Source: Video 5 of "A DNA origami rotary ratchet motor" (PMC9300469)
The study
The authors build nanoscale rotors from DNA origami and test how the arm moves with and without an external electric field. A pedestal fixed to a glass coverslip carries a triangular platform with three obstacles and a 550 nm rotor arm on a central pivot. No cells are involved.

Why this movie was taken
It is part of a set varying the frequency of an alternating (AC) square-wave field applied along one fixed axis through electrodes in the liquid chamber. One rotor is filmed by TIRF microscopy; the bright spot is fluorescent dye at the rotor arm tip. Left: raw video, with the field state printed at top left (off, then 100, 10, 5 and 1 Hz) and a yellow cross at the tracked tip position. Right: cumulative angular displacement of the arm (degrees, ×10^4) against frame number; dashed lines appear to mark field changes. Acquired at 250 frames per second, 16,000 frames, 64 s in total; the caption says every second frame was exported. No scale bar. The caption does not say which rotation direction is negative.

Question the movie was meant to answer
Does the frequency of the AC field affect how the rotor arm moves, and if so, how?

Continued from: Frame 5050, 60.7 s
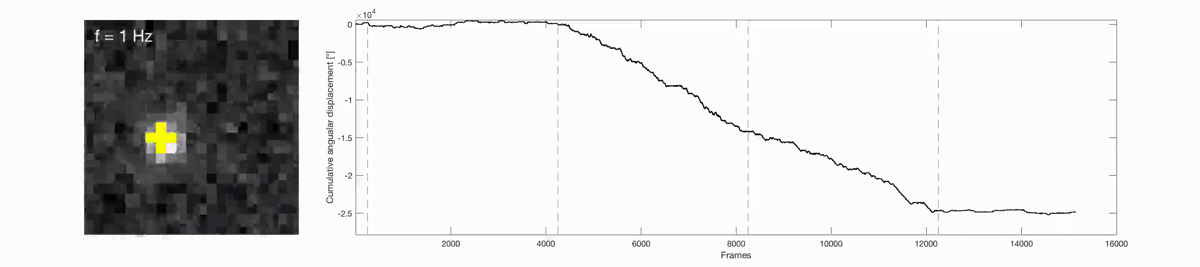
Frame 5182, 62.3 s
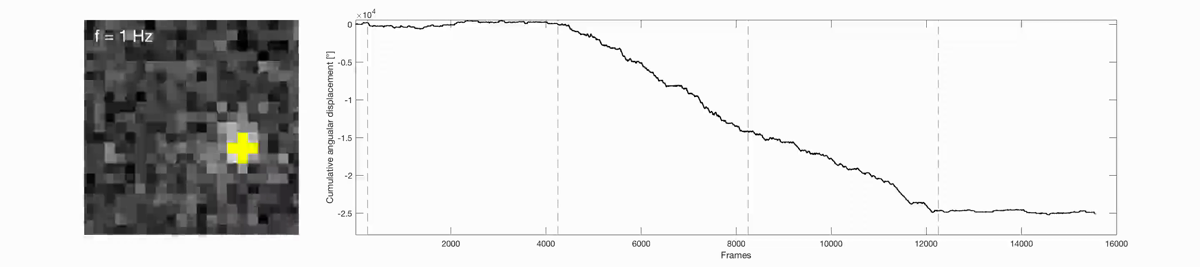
The arm crosses its circle more often for a while, yet gains no net turns, which a thermally hopping arm can do as readily as a driven one. Its tip is on one side of the pivot until about 60.8 s, on the opposite side from about 61.0 to 61.4 s, back on the first side from 61.6 to 62.2 s, and over again by 62.3 s. These waits of roughly half a second happen to be near the length of a 1 Hz push, but the preceding waits of up to 2.5 s were not, so this short stretch does not show that the field sets the timing.

The cumulative trace rises slightly as the arm first crosses, falls back as it returns, and dips a little more at the last crossing, staying within about 200° of -24,800°. The return therefore probably retraces the outward arc, while the last swing may continue around the other side in the negative sense. Crossings by either arc are expected when no steady bias picks one, although so few cannot measure a bias.

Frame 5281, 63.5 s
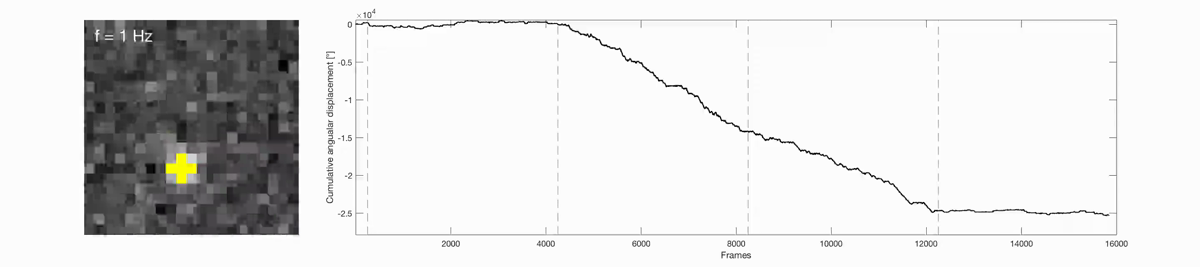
At 1 Hz the arm slips by up to about one turn in the negative sense, an isolated crossing rather than resumed rotation. Its tip dwells on one side of the pivot from 62.3 to 62.9 s, is on the other side by 63.1 s, and remains in that half, shifting through an intermediate orientation, to 63.5 s. The cumulative trace falls some 200-400°, so the arm probably continued around the circle instead of retracing its last path. At 63.3 s, one field cycle after 62.3 s, the tip is on the opposite side, which again shows no fixed relation to the field.

Over nearly 15 cycles at 1 Hz, net loss is roughly 500°, against about 130° per cycle at 5 Hz. A walk of hops in both senses could leave a remainder of this size, though a weak surviving bias in the earlier direction is also possible. Sustained turning therefore appears only at the intermediate frequencies. At 100 Hz the 5 ms pushes are probably too short to move the arm far; at 1 Hz the arm does not follow pushes that should be long enough, so little force probably reaches it. One rotor, tested in one order, cannot exclude gradual change in the rotor itself.

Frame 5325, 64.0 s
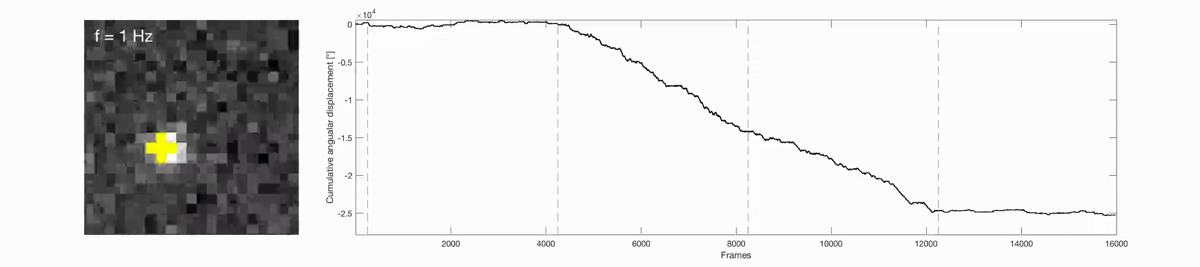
The arm ends the movie dwelling in one of its two opposite orientations while the 1 Hz field reverses around it. Its tip leaves the intermediate orientation after 63.5 s, settles within about 0.2 s in the sector it entered at about 63.0 s, and stays there to 64.0 s with only small shifts, probably thermal rattling within one well. By then it has kept to this half of the circle for about 1 s, the length of two opposite pushes. The cumulative trace remains near -25,200°, so the last slip is neither undone nor extended.

Over the whole movie, the rotor gains almost nothing at 100 Hz, about 2.4 turns per second at 10 Hz, 1.8 at 5 Hz, and roughly 0.1 at 1 Hz. The arm swings in step with the field at 10 and 5 Hz, and not at 1 Hz. The two extremes therefore probably fail for different reasons: at 100 Hz the field reverses before the arm can move far, whereas at 1 Hz the arm barely feels it. The arm still crosses freely late in the 1 Hz run, which argues against a jammed pivot, but without a return to 10 Hz, a lasting change in the rotor or chamber remains possible.

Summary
The DNA origami arm turns on a pivot above three obstacles. Thermal kicks move it constantly, and a field reversing along one axis pushes its negative charge back and forth, favouring neither sense of rotation by itself. For the first second, with the field off, the arm only wanders. At 100 Hz (about 1–17 s) it hops among orientations, often two nearly opposite ones, and ends within about a turn of zero. At 10 Hz (17–33 s) its tip changes sides in step with the field and it turns persistently in the negative sense, some 39 net turns with brief stalls. At 5 Hz (33–49 s) it follows the field still more clearly and adds about 30 turns in fast runs separated by stalls. At 1 Hz (49–64 s) it no longer follows the field: it dwells for up to about 2.5 s in either of two opposite orientations, hops between them, and nets only about 1.5 turns. The negative sense is counter-clockwise as viewed: the tip's path in the fastest 5 Hz run runs that way, and a companion rotor described as turning clockwise has a rising trace. Probably the rotor's own uneven energy landscape, set at an angle to the field, rectifies the alternating push, as in a ratchet.

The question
Yes, for this rotor: frequency decides whether alternating pushes become directed rotation. The trace is nearly flat to 17 s, bends downward just after the switch to 10 Hz (18.9–27.6 s), descends more slowly at 5 Hz (35.7–49.6 s) and flattens at 1 Hz (54.3–64.0 s). Mean speeds are about 0, 2.4, 1.8 and 0.1 turns per second. A second rotor filmed under the same sequence (Supplementary Video 6) turns the opposite way but shows the same pattern: flat at 100 Hz, about 33 turns at 10 Hz, 25 at 5 Hz and no sustained turning at 1 Hz. As to how, 100 Hz pushes are probably too brief to carry the arm over its barriers, while at 10 and 5 Hz opposite pushes can each carry it about half a turn in the same sense, with idle cycles between. The movie does not explain 1 Hz, never shows field polarity or obstacles, and does not locate the optimum. Both rotors met the frequencies in the same order with no return to 10 Hz, so a lasting change in rotor or chamber remains possible.

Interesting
First, the arm ignores the 1 Hz field. It crosses about 15 times against 30 reversals, with no fixed timing (53.8–56.3 s is one unbroken dwell), and the second rotor stays in one sector almost throughout. Settling after each push and then retracing would still show the arm changing sides every 500 ms, so I am fairly sure that is not what happens. The force on the arm is probably weak or short-lived at 1 Hz, for example through ions gathering at the electrodes or a drive that does not pass slow signals; this is a guess. Measuring the local field, and returning to 5 Hz afterward, would test it.

Second, gain per cycle is about 90° at 10 Hz and 130° at 5 Hz, but near one turn in the fast runs (45.3–48.6 s). During the 10 Hz stall (26.3–27.6 s) the arm keeps swinging in step, so a stall can be made of swings that undo each other. In a related origami rotor without designed obstacles the top speed is likewise one turn per cycle, idle cycles lower it, and at high voltage speed rises from 1 to 5 Hz and drops at 10 Hz (PMC11066961). Aligning every frame to field polarity would count productive and idle cycles.

Third, with little effective drive (100 and 1 Hz) the tip favours two nearly opposite orientations, whereas at 5 Hz it is driven to others. In the related rotor two opposite wells suffice, and rectification depends on the angle between wells and field (PMC11066961). Whether the three obstacles make these wells is unknown. Long field-off histograms, rotors without obstacles and a turned field axis would show it.

